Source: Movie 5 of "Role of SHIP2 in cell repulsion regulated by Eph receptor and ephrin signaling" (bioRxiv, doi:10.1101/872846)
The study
The authors use human HEK293 cell lines that stably overexpress either the receptor EphB2 or its membrane-bound ligand ephrinB1. They mix the two lines in culture, reduce SHIP2 with siRNA in one or both lines, and film how the cells behave when they meet.

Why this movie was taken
It shows a mixed culture at high density, at a late stage of the mixing assay, in a low power view. Green: EphB2 cells treated with SHIP2 siRNA. Magenta: ephrinB1 cells without knockdown. The colours are cell tracker dyes that fill each cell and mark only which population it belongs to (red was recoloured magenta); they do not report signalling. Single panel, 50 frames. The methods give 3 min between images for filming cell responses, but do not state it for this movie specifically. No clock or scale bar is visible in the frames seen.

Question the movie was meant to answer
How do green and magenta cells move, change shape and arrange themselves when they contact cells of the other colour or of their own colour?

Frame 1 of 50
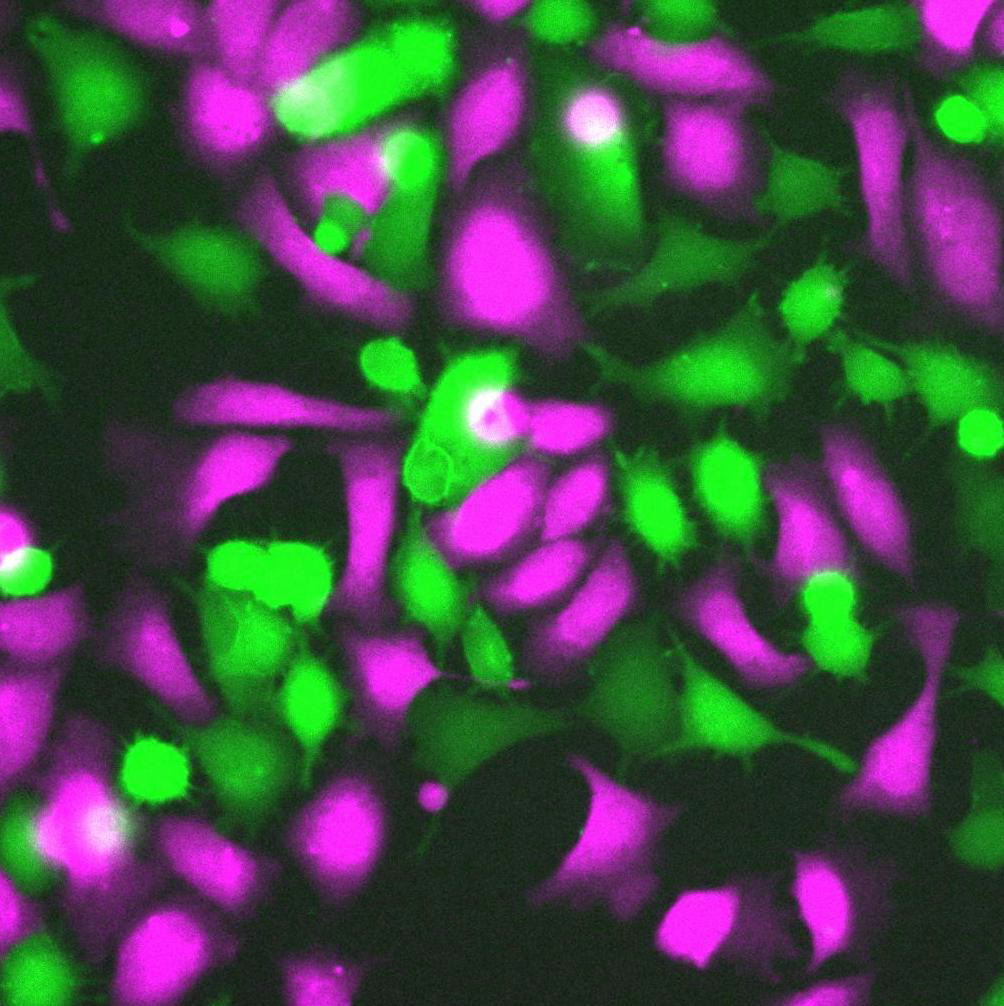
This is a two-population contact assay in which HEK293 cells carrying the receptor tyrosine kinase EphB2 are mixed with cells carrying its membrane-bound ligand ephrinB1, so signalling needs direct cell contact. In earlier work, binding clusters EphB2 and drives forward signalling that remodels actin, collapses protrusions and makes cells withdraw, while ephrinB1 signals back into its own cell. Repulsion is strong between unlike cells and weaker, but not absent, between like cells, and this difference sorts the populations (PMC5550979). SHIP2 removes the 5-phosphate from PI(3,4,5)P3 to make PI(3,4)P2, lipids that guide actin and membrane traffic. Here it is depleted only in the EphB2 cells, testing whether receptor-side SHIP2 shapes their response.

At this late stage the populations remain interspersed, with only local grouping: several smooth, oval ephrinB1 cells lie side by side near the centre, and EphB2 cells form small clusters. EphB2 cells vary widely, from flat with tapering processes to compact and fringed with fine spikes, probably filopodia or retraction fibres left by contraction. The compact cells' brighter dye fits greater thickness, though loading also varies. In a few places both dyes coincide, suggesting stacked cells or possibly engulfed material. Cell-free gaps leave room to move; one frame cannot show whether contacts repel or hold.

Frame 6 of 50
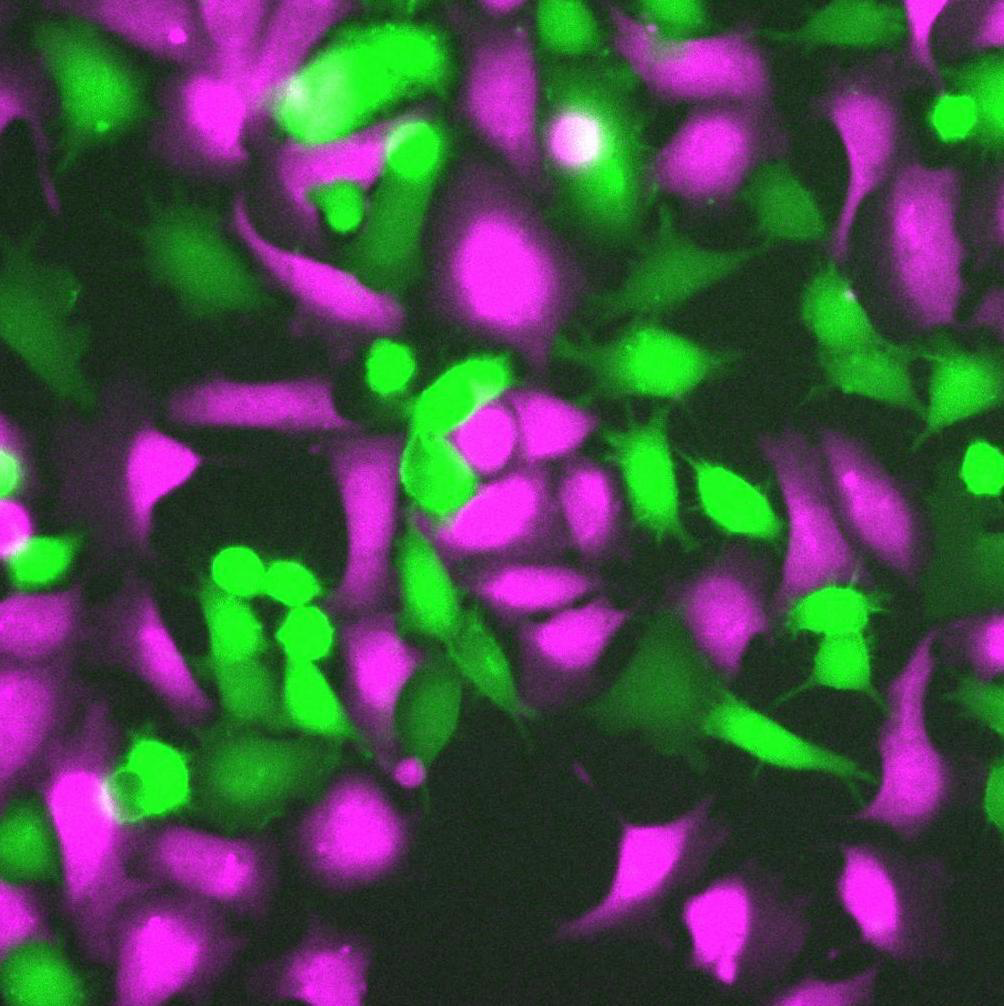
Both populations are remodelling over this interval, and unlike cells are unstacking and retracting while several like contacts hold. At the centre, the ephrinB1 cell that coincided with an EphB2 cell emerges beside its ephrinB1 neighbours, and the EphB2 cells bend around it. This favours stacking over engulfment there, though partial uptake is not excluded.

South of this group, an ephrinB1 cell pulls back its process, which thins to a thread and leaves a detached fragment. Such breakage suggests contraction against a firm adhesion. The flat EphB2 cell across the same gap collapses abruptly to an oval late in the interval, so withdrawal is not confined to one population. Actomyosin contraction is the likely cause, but whether ephrin contact triggered it is unclear.

Elsewhere a compact EphB2 mass opens into a chain of rounded cells that still touch, and a spindle EphB2 cell keeps its tail close to an ephrinB1 cell. Knockdown of receptor-side SHIP2 thus leaves EphB2 cells able to contract; without a control, its effect cannot be judged.

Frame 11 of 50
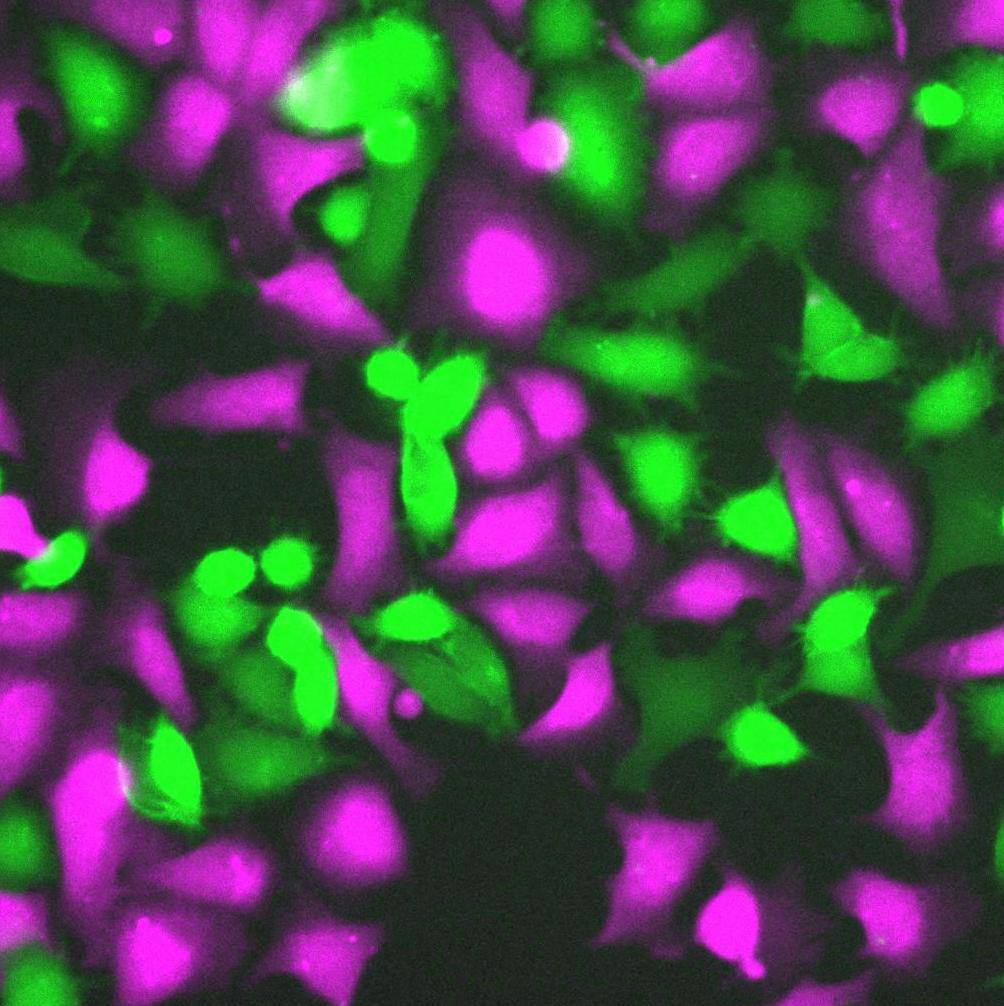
The two populations are pulling out of mutual overlap and tightening into like groups, as contact repulsion would predict. The EphB2 pair bent around the central ephrinB1 cells slides off them: its lower cell narrows progressively, the overlap disappears and a thin gap opens, while the upper cell comes to touch a rounded EphB2 neighbour. The ephrinB1 cells stay closely apposed, which strengthens the stacking reading. Just below, an EphB2 spindle withdraws its process from beside the ephrinB1 cells, compacts, and settles against two flat EphB2 cells.

The spindle whose tail lay near an ephrinB1 cell shortens gradually, then collapses to a compact body at the end. That ephrinB1 cell first thins its own process to a thread, then broadens again, so contraction is reversible. Eph-driven actomyosin contraction and loss of adhesion are probable, but ordinary motility could contribute. Like contact is not always stable: two rounded EphB2 cells in the chain part. EphB2 cells thus still withdraw despite SHIP2 siRNA.

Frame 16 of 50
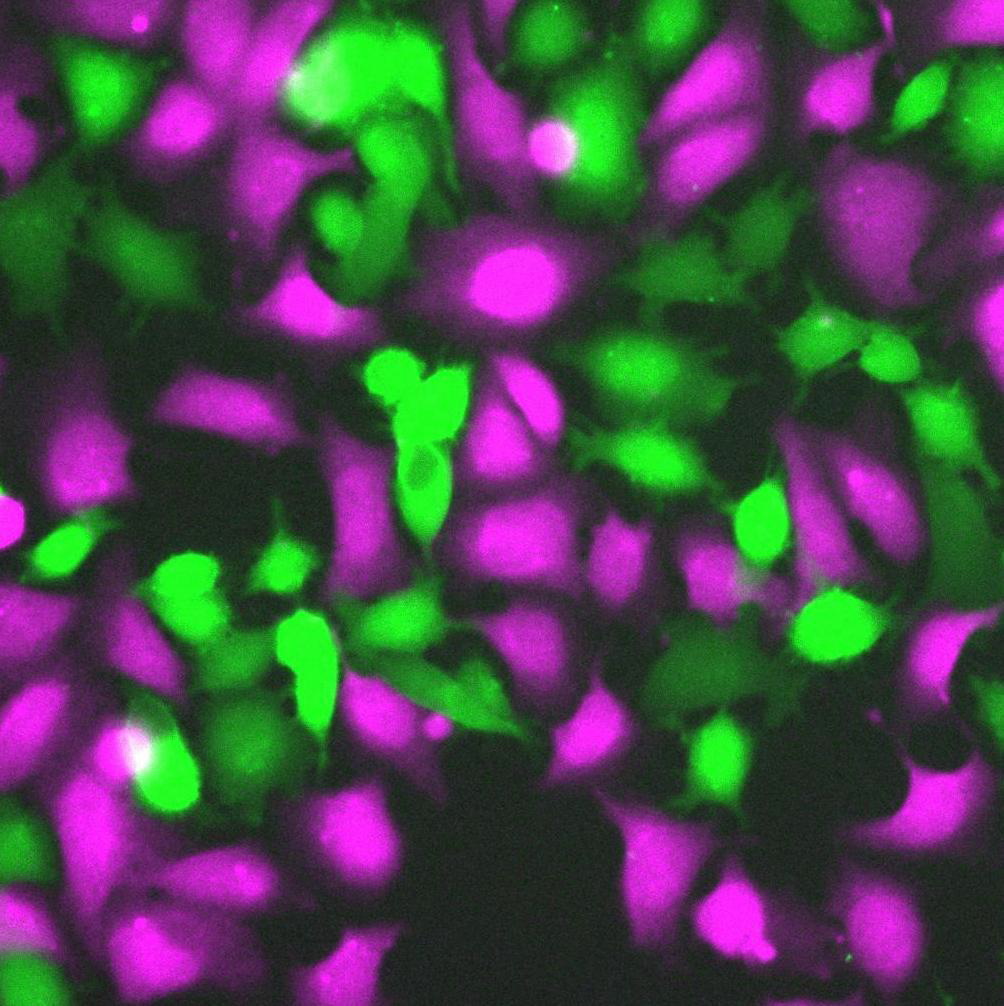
The EphB2 cells are packing onto one another while unlike contacts are still being made, so like-grouping advances without freeing the cells from ephrinB1. Beside the elongated ephrinB1 pair, two EphB2 cells that had touched end to end since the start, one compact and one with a flat foot, draw together into a single rounded mass by about frame 14 and stay next to the pair: compaction has not become escape. At the centre, the rounded EphB2 cell closes onto the pair beside it, making a column of three between ephrinB1 cells. Across the field, separate EphB2 patches fall from about 20 to 16 over this interval.

The EphB2 cell just above the rounded mass narrows and, late in the interval, gains a thin sheet overlapping an ephrinB1 cell that has already shortened, so separation of unlike cells is not one-way. Nearby ephrinB1 cells also retract; one leaves a small remnant at its former edge, consistent with tearing from a firm adhesion. Meanwhile several compact EphB2 cells re-extend, including the cell that left the chain, which grows pointed processes.

Probably, local actomyosin contraction alternates with Rac-driven protrusion. Weaker repulsion or stronger adhesion among SHIP2-depleted cells would both favour this packing; the dyes cannot tell them apart.

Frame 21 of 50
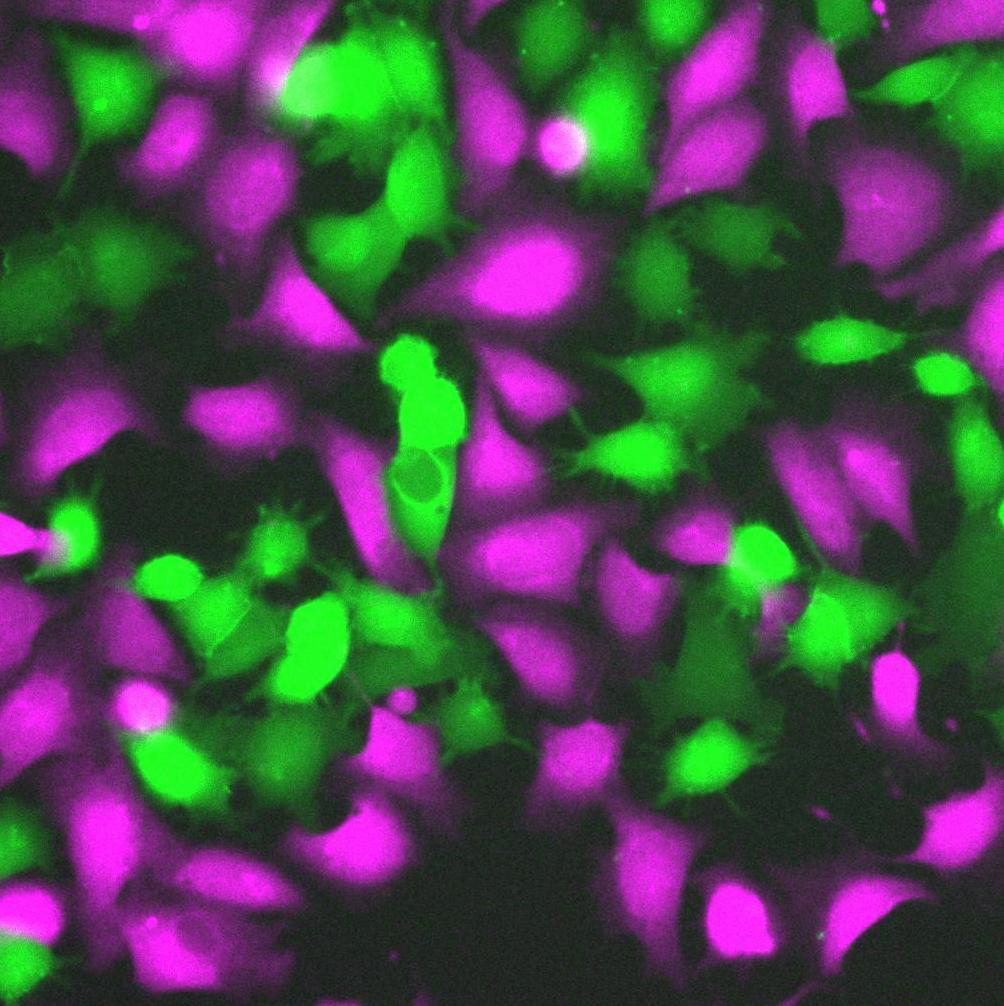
The EphB2 cells spread back out and one advances onto an ephrinB1 cell, which recoils while the EphB2 cells hold their ground. Beside the elongated ephrinB1 pair, the two EphB2 cells packed into one rounded mass re-spread together from about frame 18 into a spiky sheet, with their shared border showing inside it: they contracted and re-spread without parting. The sheet's tip reaches an ephrinB1 cell stretched by a thin tether at about frames 18 to 19. That ephrinB1 cell then pulls away and recoils into a compact body by frame 21, leaving fragments, while the EphB2 tip stays extended. This looks like repulsion of the ephrinB1 cell alone, although loss of the strained tether could also release it.

The neighbouring EphB2 cell withdraws its process along the pair and rounds up by frame 20, yet shifts onto an ephrinB1 cell on its other side: leaving one unlike contact has not freed it. To the southwest, a long-lasting overlap largely resolves as an ephrinB1 cell emerges intact from beneath or above an EphB2 edge, favouring stacking over engulfment there. At the far western edge a new unlike overlap forms.

Two touching EphB2 cells also separate, so parting does not require ephrinB1 contact; ordinary motility probably contributes.

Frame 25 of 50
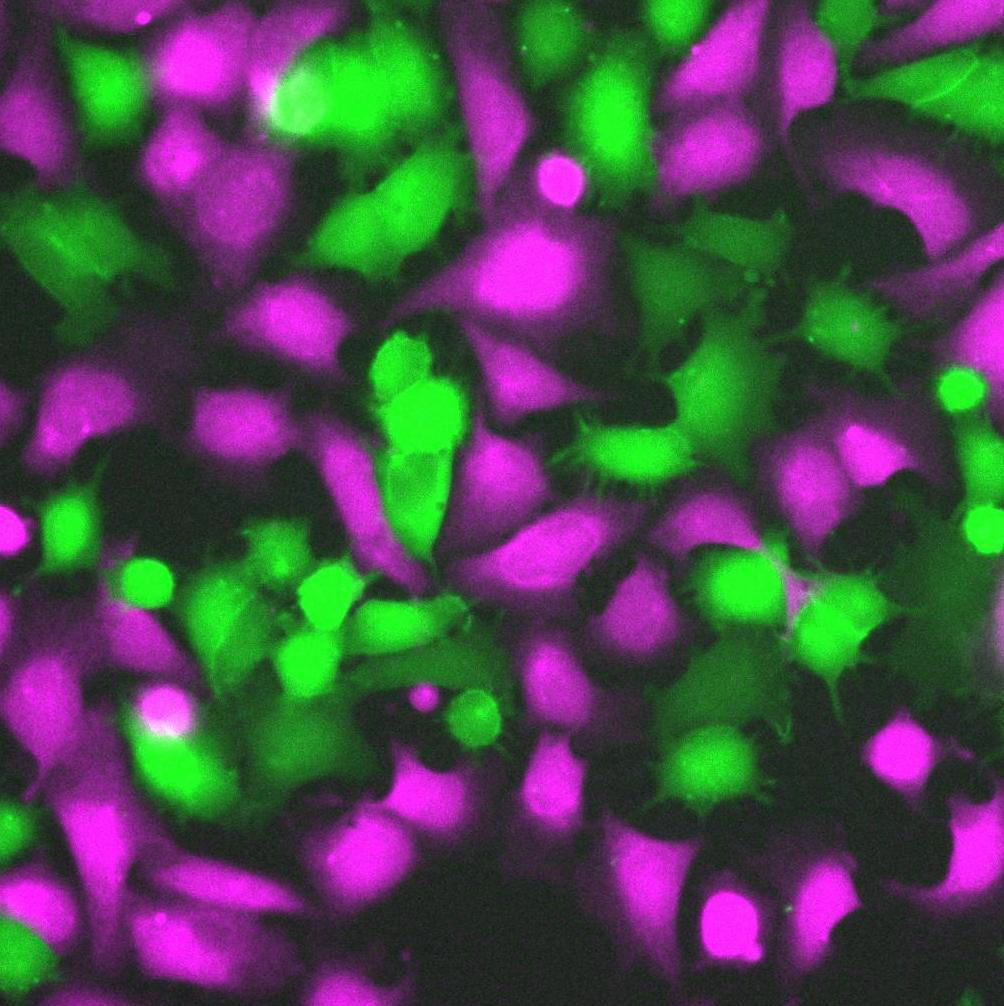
Several unlike contacts are releasing, but one ephrinB1 process stays trapped between EphB2 cells. Beside the elongated pair, the EphB2 cell that had shifted onto an ephrinB1 cell slides largely off it by frame 24 and moves closer to the two joined EphB2 cells. The ephrinB1 process between them narrows to a strand, as if squeezed and pulled thin, so separation from the cell body leaves a residual unlike contact.

Just below, the recoiled ephrinB1 cell loses its tether by frame 22, rounds up and moves away, probably as tension outlasts its remaining adhesions, while the EphB2 tip it had met stays extended. To the north, a rounded ephrinB1 cell moves clear of an EphB2 cell, and the new western overlap has already parted: some unlike contacts are short-lived despite SHIP2 siRNA.

The southwestern overlap, which I called largely resolved, has increased again. Meanwhile the northwestern EphB2 cells draw together and develop a bright shared border, fitting local like-grouping. In the central-southern group a bilobed EphB2 mass becomes two rounded bodies; these are the two neighbours from the earlier chain showing separately again, still in contact, rather than a division.

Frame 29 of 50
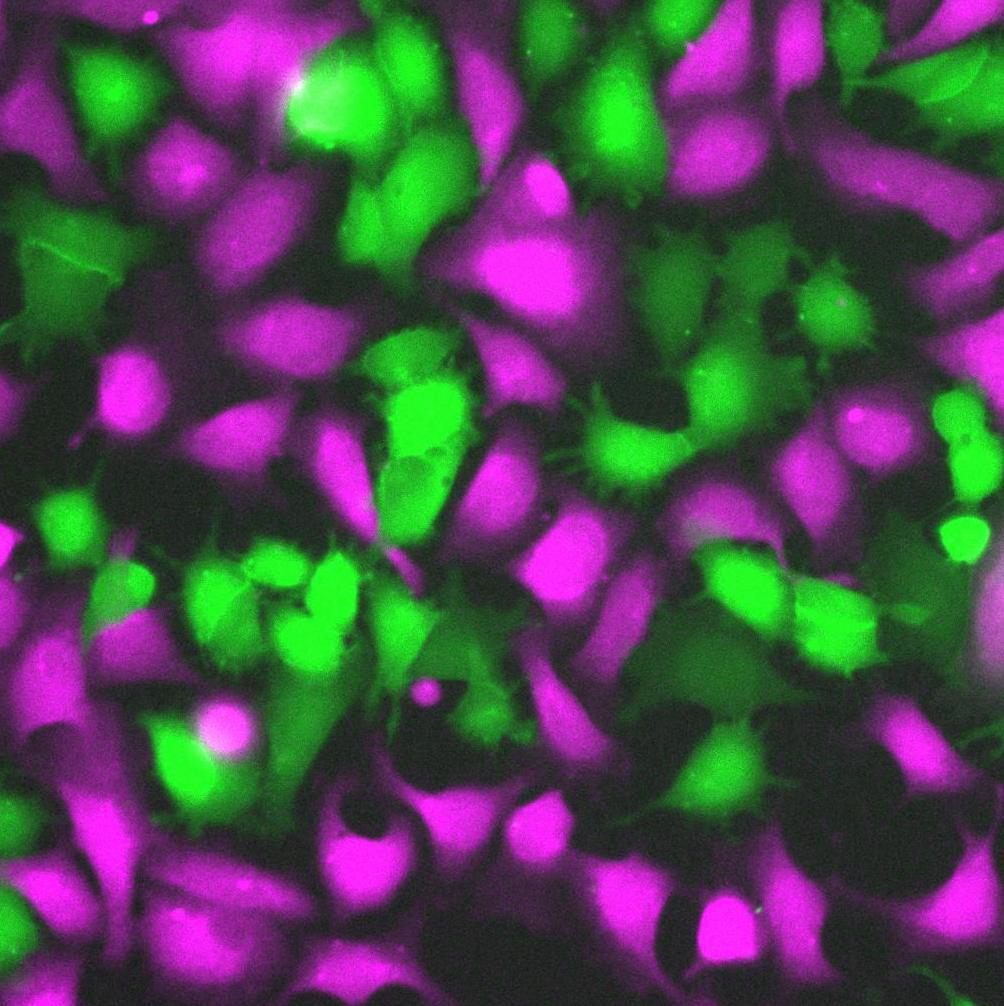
The EphB2 cells near the elongated ephrinB1 cells now close up as the ephrinB1 process trapped between them is withdrawn. This process shortens to a bright rod by frame 26, then thins to a thread along their upper edges, and the left EphB2 cell meets the two joined EphB2 cells by frames 28–29. Those two keep a bright seam along their shared border, so their like contact is holding. Eph-driven retraction of the ephrinB1 process is a likely cause, but squeezing by the EphB2 cells could contribute. The exclusion is incomplete: the left cell then tips toward the ephrinB1 cell above, where a faint new overlap appears.

Rounding is again reversible in both populations. The recoiled ephrinB1 cell below re-elongates, and a rounded EphB2 cell in the central-southern group spreads into a spiky sheet touching an EphB2 neighbour, probably through renewed actin protrusion. To the north, the freed ephrinB1 cell settles against a large ephrinB1 neighbour.

Unlike contacts nevertheless persist. The southwestern ephrinB1 cell shifts across its EphB2 partner without leaving it, and to the west a rounded EphB2 cell extends a tail over an ephrinB1 cell. Even so, EphB2 patches have become fewer and on average more than one and a half times as large as in the first frames: aggregation is advancing, though no large separate domain has formed.

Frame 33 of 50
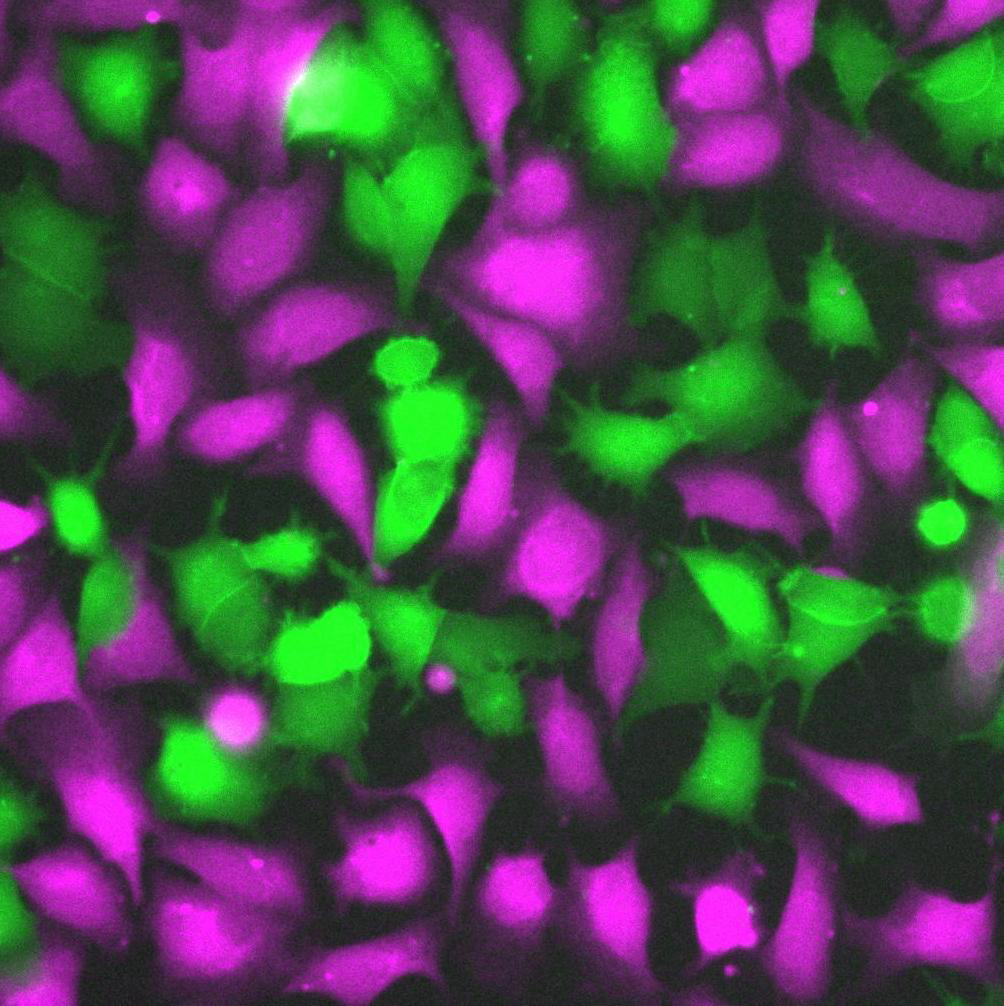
The EphB2 group and the ephrinB1 cell above now separate, but the EphB2 cells also loosen in one place. The faint overlap in my last note was short-lived: a gap begins to open by frame 30 and widens as the ephrinB1 cell draws back into an arc and the left EphB2 cell narrows. A gap also opens between this cell and the two joined EphB2 cells, though fine processes still bridge it, probably held by residual adhesions. The joined two stay together along their bright seam, re-spread into a pointed foot and keep an ephrinB1 sliver at their upper edge.

To the east, a very flat EphB2 cell collapses within one frame into an oval, tethered to the joined cells. Such speed fits actomyosin contraction with sudden adhesion loss. It ends against an ephrinB1 cell, so rounding again fails to free it; a trigger by ephrin is unproven. In the central-southern group an EphB2 cell draws in its long tail around frame 31.

Below the joined cells, an ephrinB1 cell crosses open space and brings its tapering front almost up to an EphB2 cell, which has a fine process reaching out beside it, while western EphB2 cells spread broadly together. Migration thus keeps bringing unlike cells close.

